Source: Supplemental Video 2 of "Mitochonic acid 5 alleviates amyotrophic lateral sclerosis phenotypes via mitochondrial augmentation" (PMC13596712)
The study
The authors test MA-5, a compound that targets the mitochondrial protein mitofilin/MIC60, in a Drosophila ALS model, in patient skin fibroblasts and in motor neurons differentiated from patient induced pluripotent stem cells (iPSCs).

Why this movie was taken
To follow mitochondrial movement in living human motor neurons derived from iPSCs of ALS patients carrying SOD1 mutations, given either DMSO (vehicle) or 100 nM MA-5. Mitochondria are stained with MitoTracker Green (green). Imaged on a KEYENCE BZ-X700 microscope and tracked with KEYENCE VW-H2MA software. Two fields are shown side by side. The panels carry no treatment label; the software title bar appears to read reference, then comparison, so left is probably DMSO and right MA-5, but this is not stated. Which of the two patient lines is shown is also not stated. The small numbered white marks are probably the software's tracking points. Printed clock: 0 to 4 min 55 s, 60 frames, about 5 s apart. Scale bar length not stated.

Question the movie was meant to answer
How do mitochondria move in these neurons, and does movement differ between the two treatments?

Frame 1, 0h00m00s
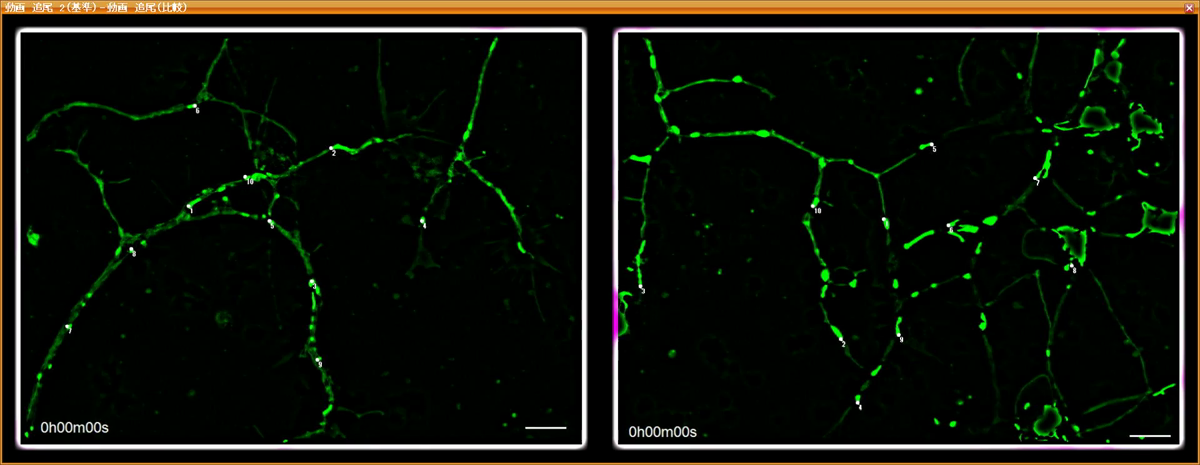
Living human motor neurons carrying SOD1 mutations are spread out as thin neurites, and MitoTracker Green marks the mitochondria inside them. The dye reports mainly where mitochondria are, and is a poor measure of how well they work. Neurites can extend far from the cell body, so they depend on microtubule motors: kinesin-1, linked through Miro and TRAK, generally carries mitochondria outward along axons, and dynein brings them back. Many mitochondria normally stay docked where ATP and calcium buffering are needed. In cultured rodent neurons, mutant SOD1 selectively cuts outward transport by lowering Miro1 [PMC5886184]. MA-5 targets MIC60, which organises cristae junctions, so it might restore movement indirectly by improving energy supply; the movie probes that link.

At time zero, mitochondria already populate neurites in both fields. In the probable DMSO field they are mostly small and closely spaced along long, merging neurites. No cell body is clear there, but one branch ends in a faint fan of thin processes, probably a growth cone, which suggests a distal region. In the probable MA-5 field, several cell bodies show mitochondria around dark, probably nuclear, centres, and nearby neurites hold larger rods and clumps separated by nearly empty stretches. The larger profiles could be long mitochondria or unresolved clusters. Because the fields differ in neuronal region and density, these differences cannot be credited to treatment, and one frame cannot separate moving from docked mitochondria.

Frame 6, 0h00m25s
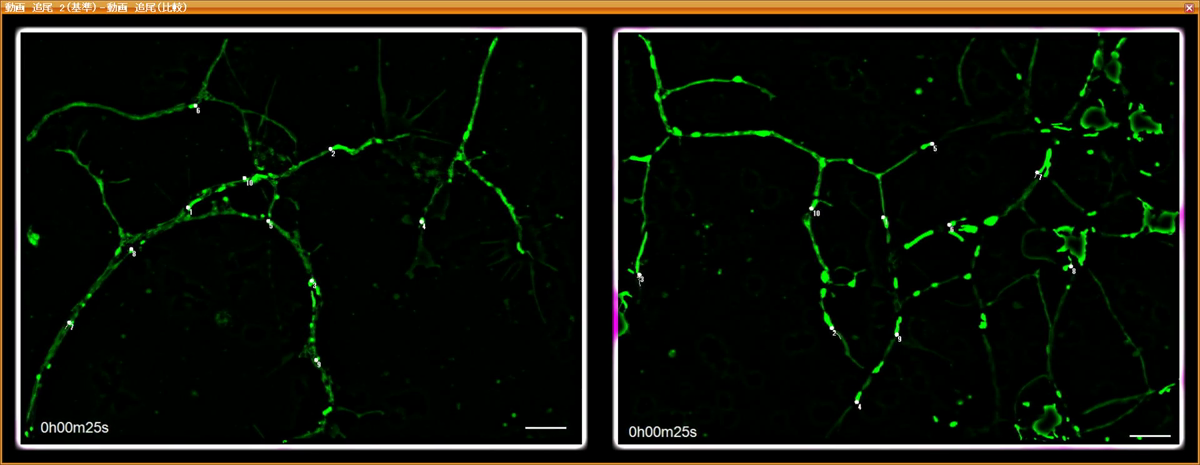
The neurons are keeping most of their mitochondria parked while motors carry a few, and each field shows a run. In the probable MA-5 field, one small mitochondrion on a thin neurite between the cell bodies stays almost put for about 5 s, then runs steadily the same way to 25 s, covering about one scale bar. This is far too directed for diffusion, and the pause followed by a run suggests that a motor engaged or overcame a tether. Kinesin or dynein could be responsible, because the neurite's parent cell is unclear.

In the probable DMSO field, a small, fainter mitochondrion next to point 7 does much the same. It runs down the neurite, away from the junction near point 8, and covers more than half a scale bar between 5 and 20 s, at a similar speed. It passes neighbours that do not move, so the neurite itself is not sliding. Motors can therefore make fast runs in these neurons too. Point 7 briefly shifts the same way and then jumps back, so its mark may have followed the passing mitochondrion.

Back in the probable MA-5 field, tracked profiles 2 and 3 creep along their neurites by about a third of a scale bar. Nearby rods and clumps hardly move, consistent with docking. With one clear run in each field, this interval gives no drug contrast in fast transport; only the slow creep favours the probable MA-5 field.

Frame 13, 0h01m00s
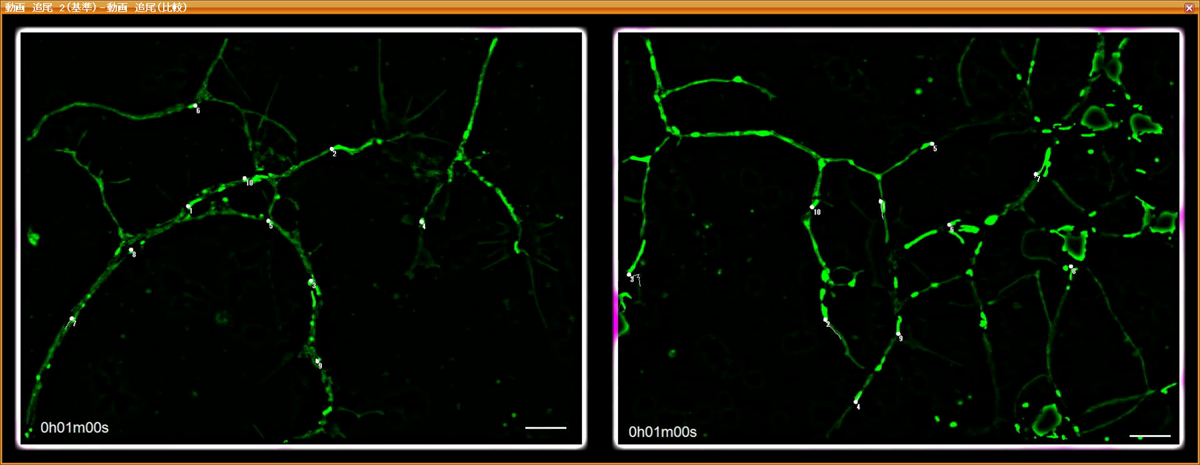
Runs break up into pauses and reversals in the probable MA-5 field, while most mitochondria in both fields stay parked. The mitochondrion that ran earlier slips back by about a fifth of a scale bar by 30 s and then holds. On a neurite above the cell bodies, a string of three closely spaced mitochondria enters the field at about 35 s and advances together, its front covering roughly one scale bar by 1:00. Moving in step suggests that they are linked or share a track. Tracked mitochondrion 1 advances toward its branch point between about 30 and 50 s, by less than half a scale bar. Profile 2 keeps creeping as a whole body but slows after about 40 s. Persistence followed by stalling fits motor pulling opposed by tethers or crowding.

Mitochondrion 4 shifts a little toward its neighbour by 35 s and then returns, as alternating motor pulls or recoil on a tether would produce. Point 3 is misleading here: between 25 and 40 s its mark passes from the rod to a small mitochondrion beside it. The rod and this neighbour then lie end to end, in contact or fused. Profiles 6, 7 and 9 stay put, so stage drift does not explain the movers.

In the probable DMSO field, the running mitochondrion reaches about one scale bar of travel by 30 s and merges with docked ones, and point 7 drifts slightly the other way. The contrast now favours the probable MA-5 field, but on few mitochondria.

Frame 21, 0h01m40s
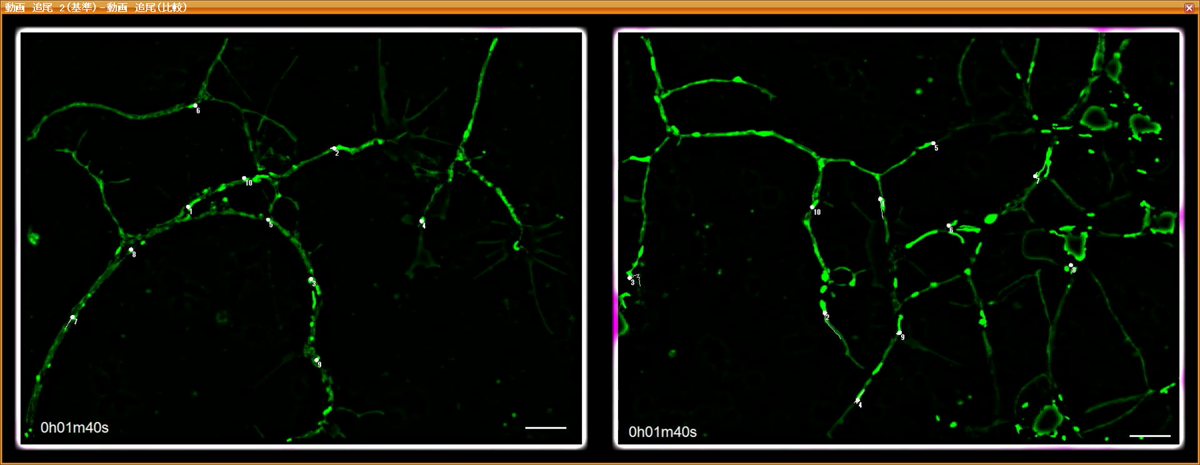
Mitochondrion 4 in the probable MA-5 field makes a second, larger round trip. It moves along its neurite toward its neighbour by about a third of a scale bar, fastest between 1:05 and 1:15, then slides back more slowly and ends close to where it began at 1:40. The string of three on the neurite above the cell bodies does something similar: it retreats by about a third of a scale bar by 1:20, then comes forward again by 1:40. Opposing kinesin and dynein, or a motor stretching an elastic tether that then pulls back, would explain both. Either way, they spend motor work for almost no net transport. Profile 2 slows further but still gains about a seventh of a scale bar, and mitochondrion 1 gains a little and then holds.

In the probable DMSO field, mitochondria along the neurites stay essentially parked, and the visible change is at a neurite's end. Thin processes fan out there, and two of them lengthen by about a third of a scale bar in these 40 s, as growth-cone filopodia would, though a change in focus could help reveal them. The mitochondrion at the fan's centre curls into a more compact shape. In zebrafish retinal axons, mitochondria also collect in the centre of growth cones [PMC6751374].

More mitochondria move in the probable MA-5 field, but here mostly back and forth, so this shows motility rather than improved delivery.

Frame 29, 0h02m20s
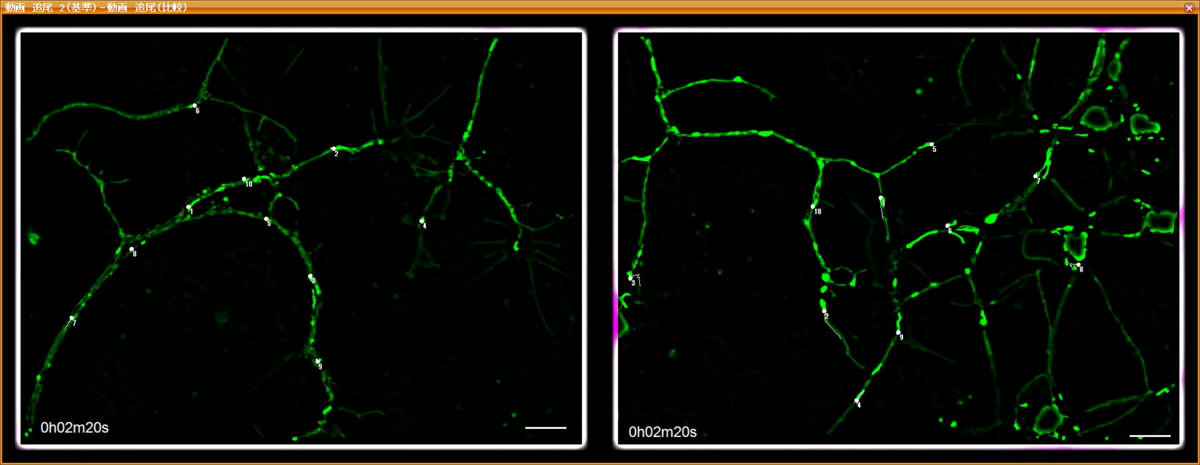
A mitochondrion in the probable DMSO field makes a quick run and then recoils. At 1:50 a small one emerges from the junction near point 8 and moves along the neurite away from it by just over half a scale bar in 10 s, then slips back by about an eighth of a bar and holds. It travels the same way as the mitochondrion that ran past point 7 at the start, so this neurite repeatedly supports fast transport. The partial return suggests a motor that let go, an opposing pull or an elastic tether. Farther away, a round mitochondrion at the end of the descending neurite creeps about a seventh of a bar back along it.

In the probable MA-5 field, neurite traffic is limited mainly to the string of three, which keeps moving back and forth. Just below the central cell body, two rounded mitochondria near point 8 change abruptly between 2:10 and 2:15: one lengthens and comes to lie closer to the cell body. Motor pulling or a change in shape or focus could do this. The mark itself jumps off the mitochondria at this step, so its shift does not measure transport. Around the upper cell bodies, a curled rod gives way to a row of small spots, by rearrangement, division or a focus change.

Mitochondrion 4 makes no third large excursion. In this interval the clearest directed run is in the probable DMSO field, which argues against a simple mobile-versus-parked contrast.

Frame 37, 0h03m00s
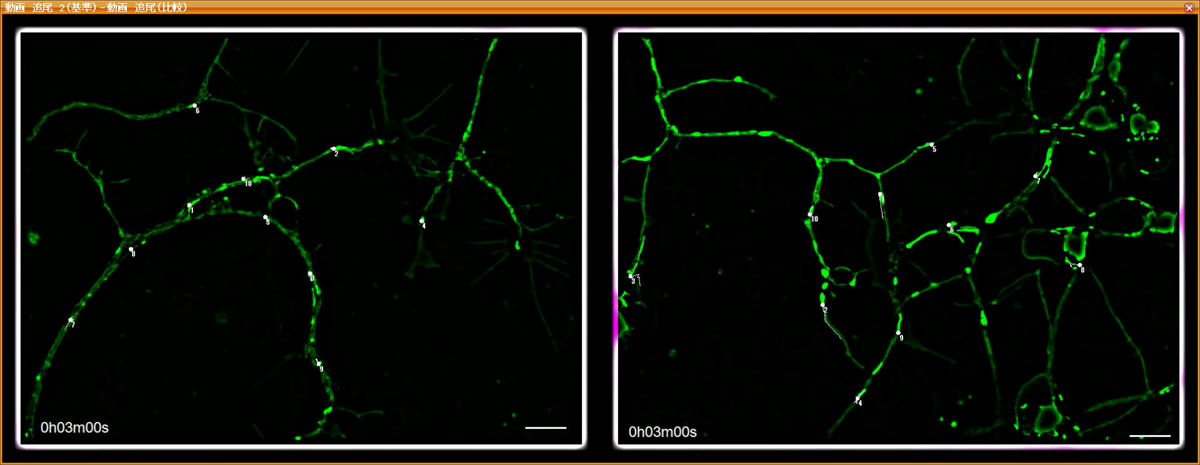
The neurons keep nearly all their mitochondria docked, and most of the remaining movement is slow creep. In the probable MA-5 field, mitochondrion 10, almost still until about 2:25, slides away from the branch point above it by roughly a fifth of a scale bar, mostly before 2:45, then stalls. Farther along what looks like the same neurite, profile 2 keeps up a smaller creep the opposite way, toward 10. Opposite shifts argue against stage drift or the whole neurite sliding. They would fit kinesin and dynein acting on different cargoes, or microtubules of mixed polarity in a bundle or dendrite. Local shortening of the neurite could also bring them together. Mitochondrion 1 gains only slightly toward its branch, and mitochondrion 4 stays near its starting place.

The probable DMSO field creeps too, more gently. On its descending neurite, mitochondria 3 and 9 drift apart, each by a little less than a tenth of a scale bar, and the round mitochondrion near that neurite's lower end edges farther along. These shifts are small but steady, and well above the wobble of marks that stay in place, so weak pulling or slow remodelling of the neurite acts here as well. The difference between fields is therefore one of degree, with no clear long-range run in either.

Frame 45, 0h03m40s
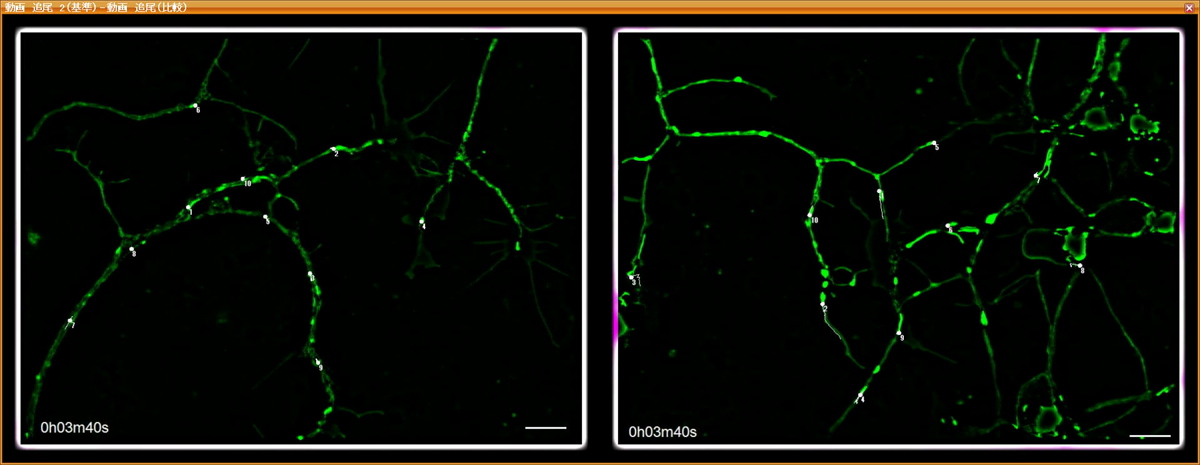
The neurons stay in their docked state, with small position adjustments and no long-range delivery. In the probable MA-5 field, mitochondrion 4 again edges along its neurite toward its neighbour, by about a tenth of a scale bar, and has not clearly returned by 3:40. It leans the same way as in its earlier excursions but much less far, which fits a motor intermittently pulling on a still-tethered organelle. Mitochondrion 1 gains another very small step toward its branch. Point 5 shifts slightly only at the end, too little to tell a starting run from flicker.

The creep of 10 and 2 has essentially stopped, so their approach did not continue. Near the central cell body, one of the two mitochondria beside point 8 bends into a hook against the cell body, while the other fades away. The fading could be movement out of focus as well as transport. The mark at point 8 no longer sits on either, so its stillness says nothing about docking.

In the probable DMSO field, tracked shifts are close to tracking jitter. The fields now differ little, so this interval adds almost no evidence of a treatment effect.

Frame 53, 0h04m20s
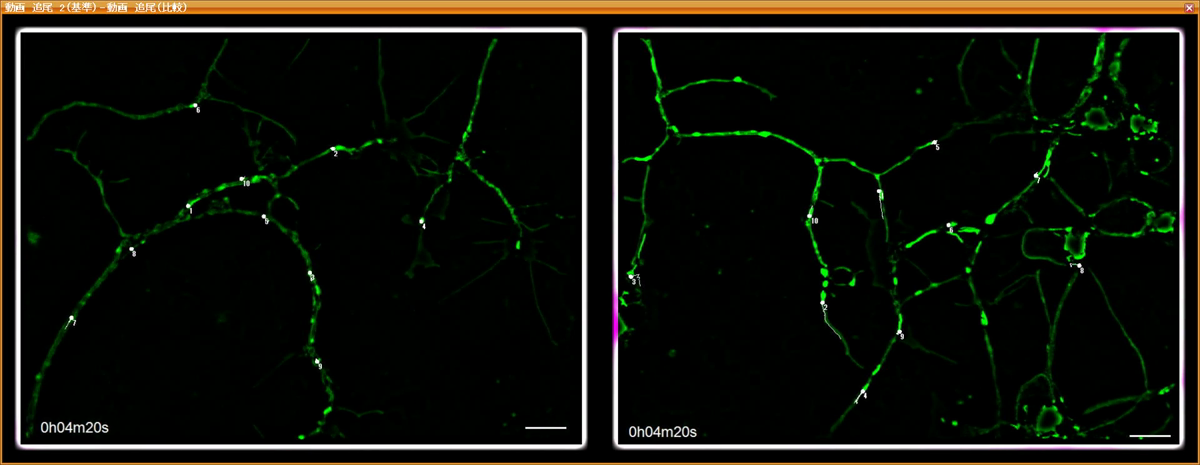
Two mitochondria in the probable MA-5 field are pulled outward and partly give ground, while nearly all others stay docked. Mitochondrion 5 moves along its neurite away from the branch near mitochondrion 1, by about a sixth of a scale bar measured from its resting place, until about 4:00, and has slid back roughly halfway by 4:20. Its trailing end thins and dims as it goes, so it may be stretched as well as carried. Mitochondrion 4 creeps on toward its neighbour by roughly a seventh of a scale bar to about 4:00, then slips back slightly. Both look like short motor pulls against a restraint, such as a tether or crowding. Mitochondrion 4 keeps more of its gain than in its first two excursions, which might mean re-docking farther along. Points 1, 2 and 10 barely change.

In the probable DMSO field, mitochondrion 7 slips slightly along its neurite, by less than a tenth of a scale bar, while its tracked neighbours hold almost still. At the neurite's fan-shaped end, one long thin process lengthens while others on the opposite flank shorten or vanish. Such opposite changes fit growth-cone filopodia better than a uniform focus shift. The small differences in mitochondrial movement cannot support a drug effect on their own.

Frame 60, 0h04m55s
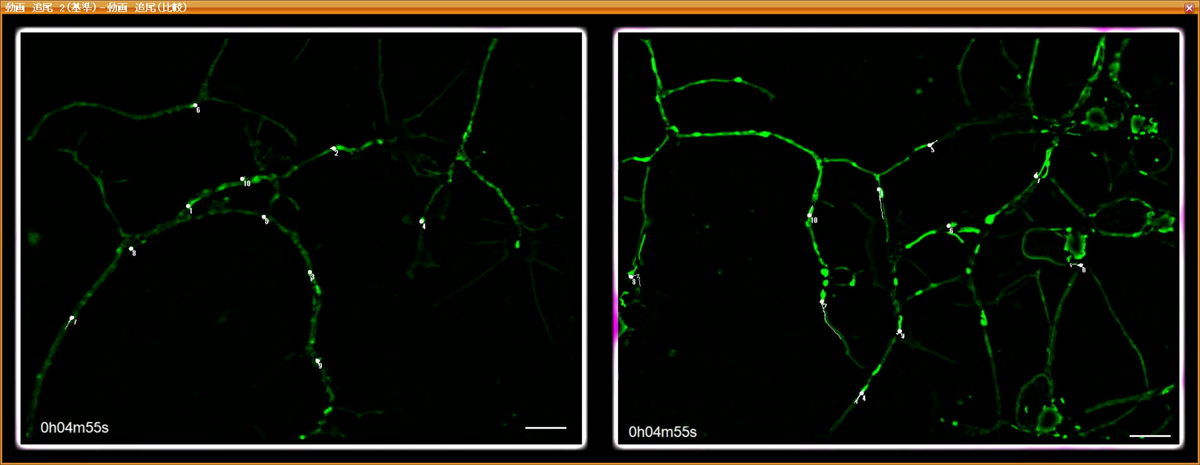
The neurons end the movie with nearly all mitochondria docked and two earlier pulls relaxing. In the probable MA-5 field, mitochondrion 5, displaced outward at about 4:00, completes its return: it pauses, then slides toward the branch near mitochondrion 1 by roughly an eighth of a scale bar after 4:25, mostly before 4:40, and ends slightly past its original place. Mitochondrion 4 has slid back about a tenth of a scale bar from its 4:00 peak but stays about a quarter of a bar from its first position. So one mitochondrion went out and back with no net gain, and the other lost part of its gain. Partial recoil followed by re-docking, or opposing motors, would explain both. In the probable DMSO field, mitochondrion 7 keeps its small displacement and the others stay parked.

Over nearly five minutes, both fields contain directed runs: a single mitochondrion and a string of three in the probable MA-5 field, and two small mitochondria on one neurite in the probable DMSO field. The probable MA-5 field also shows more oscillation and creep among its tracked points, most of it with little net delivery. With one unlabelled field per condition and different neuronal regions, this is consistent with MA-5 increasing motility, but cannot establish that or show that better energy supply is responsible.

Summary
These human motor neurons keep most mitochondria docked along their neurites, while motors probably move a few along microtubules. In the probable MA-5 field, one small mitochondrion runs about one scale bar by 0:25, then slips back by a fifth. A string of three enters above the cell bodies at 0:35, advances about one bar by 1:00, then moves back and forth. Profile 2 creeps close to one bar over the movie, mostly early. Mitochondrion 1 advances between 0:30 and 0:50, then creeps another third of a bar. Mitochondrion 4 goes out and back between 1:00 and 1:40, then out again after 3:00, peaking at 4:00 and partly returning. Mitochondrion 5 goes out and back between 3:40 and 4:40.

In the probable DMSO field, most mitochondria stay nearly in place, but two small, untracked ones run along one neurite away from the junction near point 8: about one bar from 0:05 to 0:30, and just over half a bar from 1:50 to 2:00. Others creep; mitochondrion 3 shifts by roughly a quarter of a bar overall.

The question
The movie answers this partly. Most mitochondria stay docked, and a few make short, interrupted runs, oscillations and creeps. Directed runs of about one scale bar, at similar speeds, occur in both fields; compare the 0:10, 0:15 and 0:20 frames just beyond point 7. What differs more is the number of tracked mitochondria that creep or oscillate, which is greater in the probable MA-5 field, mainly before 1:40.

The direction fits MA-5 increasing motility, but only weakly. The treatment labels are inferred, there is one field each, and the probable MA-5 field shows cell bodies while the probable DMSO field shows growth-cone-like ends. Some marks mislead: point 3 passes to a neighbouring mitochondrion, and point 8 jumps off its target. The movie cannot show improved delivery, better energy supply or rescue toward healthy transport.

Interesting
1. Mitochondria 4 and 5 and the string of three move out and back. They may be pulled by opposing motors or held by an elastic tether such as syntaphilin. The motion is clear, the cause uncertain. Faster imaging with labelled microtubules and syntaphilin knockdown would test this.

2. In the probable DMSO field, thin processes fan from a neurite's end like filopodia of a growth cone. One lengthens from about half a scale bar to about two, while others shorten or vanish after about 3:30. A mitochondrion sits at the fan's centre and becomes compact, as mitochondria gather centrally in zebrafish growth cones [PMC6751374]. Opposite changes argue against focus alone, so confidence is moderate. A membrane or actin marker with z-stacks would decide.

3. Signal falls by roughly two-fifths in the probable DMSO field and a fifth in the other, where mitochondria around the upper cell bodies look more broken up. Cell-body outlines also shrink and background specks fade, so bleaching with focus drift is likeliest, and light-induced stress is possible. Lower exposure, z-stacks and a membrane-potential dye such as TMRM would separate these.

